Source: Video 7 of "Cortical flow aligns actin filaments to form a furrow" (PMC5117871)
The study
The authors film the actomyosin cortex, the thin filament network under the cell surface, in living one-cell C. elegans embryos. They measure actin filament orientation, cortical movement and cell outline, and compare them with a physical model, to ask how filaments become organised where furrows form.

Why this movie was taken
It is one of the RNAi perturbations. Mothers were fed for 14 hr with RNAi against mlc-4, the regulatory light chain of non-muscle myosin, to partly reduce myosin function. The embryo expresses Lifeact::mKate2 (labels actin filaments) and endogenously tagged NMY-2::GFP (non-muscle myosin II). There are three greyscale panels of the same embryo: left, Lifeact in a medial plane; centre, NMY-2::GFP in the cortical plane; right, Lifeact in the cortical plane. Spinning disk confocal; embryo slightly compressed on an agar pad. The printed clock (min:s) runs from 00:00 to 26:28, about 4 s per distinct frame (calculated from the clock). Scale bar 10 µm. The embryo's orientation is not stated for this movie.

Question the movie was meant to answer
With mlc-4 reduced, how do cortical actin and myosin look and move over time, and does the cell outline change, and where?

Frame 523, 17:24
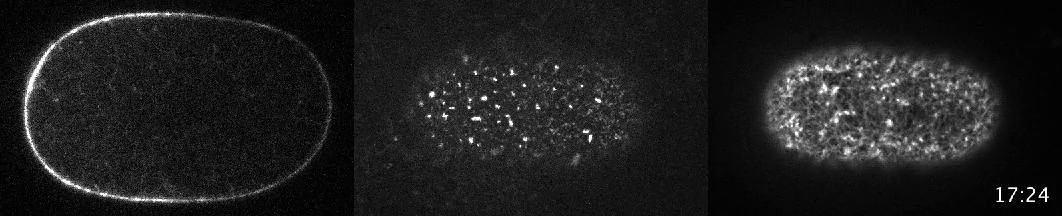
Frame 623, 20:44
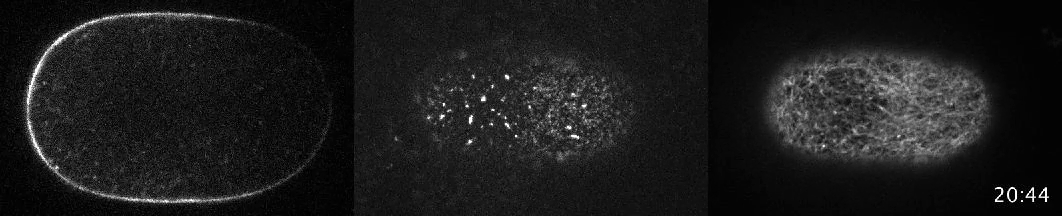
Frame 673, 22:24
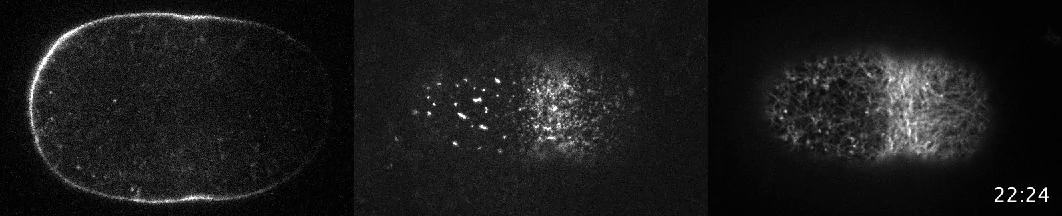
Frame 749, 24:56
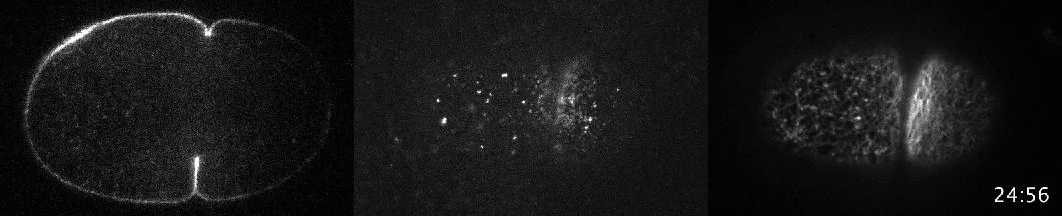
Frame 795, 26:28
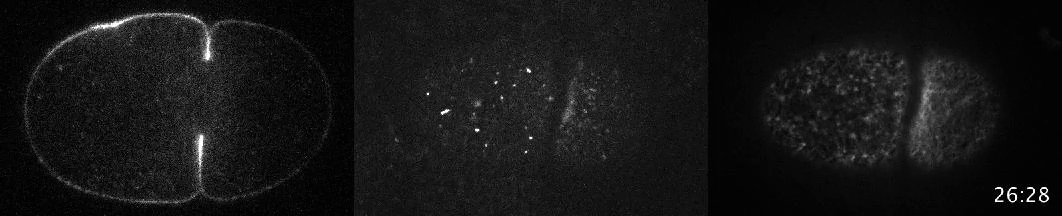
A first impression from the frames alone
The anterior actin crescent moves toward the future lagging flank before ingression becomes one-sided. At 19:36-20:44 the thick medial actin layer is fairly centred on the anterior pole. By 21:52-22:40 it is already weighted toward one flank, while the two equatorial dimples are still similarly shallow. The strong one-sidedness appears only around 24:08, and the lagging furrow is on the flank that received the crescent. In other zygotes, ring constriction can drive cortex from the leading to the lagging edge, but here the shift seems to come first. Inference: rotation of the cortex, or uneven polar relaxation, might load one flank with thick cortex and delay its furrow. The notes treat the shift as a possible consequence of one-sided closure and do not use this timing.

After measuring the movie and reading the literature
Uneven actin loss before one-sided cell division
In one dividing worm egg with weakened myosin, actin thinned unevenly around the front of the cell and stayed thick on one side, one to three minutes before the cleavage furrow on that side fell behind, but three other embryos did not show this order of events.

The test that most weakens this finding comes first: the claimed order, anterior actin imbalance before one-sided furrowing, holds in this embryo and in none of three others (1 of 4). In Videos 1, 5 and 6 the furrow difference appears about 10 s before the actin change, or is indistinguishable from it. There is no second mlc-4 movie, spindle marker or full volume, so repeatability in this condition and cause cannot be tested here.

In this embryo the order is real. I unrolled the medial outline and measured Lifeact and furrow depth over time. The flanks are nearly balanced at 19:40 (imbalance 0.06). Imbalance rises from 20:16-21:08, depending on baseline, and reaches 0.40 at 21:52. The bottom furrow overtakes only at about 22:00-22:04 and leads reliably from about 22:50-23:30. Before that the future lagging furrow is slightly deeper, by 0.04-0.09 µm, a near-noise difference in the opposite direction.

The word 'moves' is mostly wrong for the early phase. By 21:40 the top half keeps 79% of its actin and the bottom 44%. Sliding the original profile by 2 µm would give an imbalance of 0.06, and by 13 µm only 0.12, against 0.34 observed. Unequal loss is therefore the main change, sparing a patch about 5-15 µm toward the top. Some sliding does occur: at 21:00-22:00 flow toward the top is 1-2 µm/min and the patch shifts by less than 2 µm. The patch then thickens, and after 23:00 travels about 4 µm/min toward the lagging furrow as closure becomes one-sided. The brightest point was already on the top side from the first minutes, where a fold later lay.

My reading is that uneven actin loss exposes an existing off-centre patch, which ring-directed flow later carries. Only the loss, thickening and travel are seen. Polar relaxation, an off-axis spindle, and origin in the fold are inferred. A causal delay of the furrow is untested, and flow on the lagging flank is not slower, which speaks against it. The heavier side lags in 3 of 4 embryos, against 2 expected by chance; the unperturbed embryo does not fit.

The source paper treats the embryo as symmetric about its long axis; the mlc-4 figures show no flank comparison and no 14 hr embryo. The nearest paper opened, Hsu et al. 2023, explains asymmetric closure through ring-driven compression and suppressed flow on the lagging side. What remains new is a single embryo in which flank-to-flank actin loss comes first. Full-volume imaging of many mlc-4 embryos with a spindle marker would decide whether it matters.

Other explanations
(a) Early rotation or sliding as the main cause (reader's first idea): about 10%. For: flow toward top at 21:00-22:00. Against: a rigid 2 µm shift gives imbalance 0.06, not 0.34; no consistent regional flow before 21:00 (one weak value of +0.77, correlation 0.46); sideways cortical-plane motion anterior to mid-cell at most about 0.4 px per 8 s before 22:40, about 0.5 µm/min, though that plane samples only one face.
(b) Consequence of one-sided closure: about 15% for the early imbalance here (it precedes any bottom lead), likely for the late travel, and the better fit to timing in the other 3 embryos.
(c) Uneven polar relaxation from an off-axis spindle, which could clear the bottom and make its furrow lead (common cause; reader's second idea): about 40% as a contributor, overlapping with the best explanation. Not testable without a spindle marker. Hsu et al. state that off-centre spindles induce one-sided furrows.
(d) Dense patch mechanically delays its furrow: about 10%; no slower top flow, no perturbation.
(e) Tilt, focus, bleaching: about 5%; flank outlines stable.
(f) Coincidence of patch side and lagging side: cannot be excluded (3 of 4 against 2 expected).

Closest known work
Nearest opened: PMC10709429 Hsu 2023 (passages read). Same: asymmetric closure in this zygote; ring constriction compresses lagging cortex; that compression suppresses ring-directed flow; spindle off-centring can set the leading side; MRLC (myosin light chain) knockdown reduces closure asymmetry. Differs: ring-driven and after onset; no eccentric anterior actin patch beforehand in the passages read.
PMC6063732 Khaliullin 2018 (passages): poles expand and cortex flows to the ring, faster on the leading side first; fits the late travel, except lagging-side flow is not slower here.
PMC7401816 Chapa-y-Lazo 2020 (passages): myosin removed from poles before furrowing, related to spindle-pole distance; passages concern the long axis, not the two flanks.
PMC6803361 Singh 2019 (opening and passages): compression induces rotational flow that redistributes cortex; little sideways motion here early.
PMC12013513 anillin 2025 (passages): spindle-independent control of unilateral closure described as incompletely understood.
Left as new: one embryo in which side-to-side uneven actin loss precedes the furrow asymmetry. PMC7546906, PMC9799973, PMC8065111 seen only as search results.

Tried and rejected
Weighted centroid as evidence of motion: rejected, loss alone shifts it. Rigid-shift model: rejected as main cause. My earlier 'patch static' wording: narrowed, because a shift of under 2 µm and flow of 1-2 µm/min occur at 21:00-22:00. Polar sampling: replaced by arc-length kymograph. Column-argmax furrow tracking: spikes before about 19:00, noisy bottom tip after about 25:00. Equatorial actin as the first cue (bottom 483, top 304 at 19:40): fixed windows straddle the actin boundary and onsets are unstable; an earlier ring asymmetry is therefore not excluded. Depth readouts in Videos 1, 5 and 6 fail once folds form, so leading side came from images. A velocity of -14.93 µm/min is a search-edge failure.

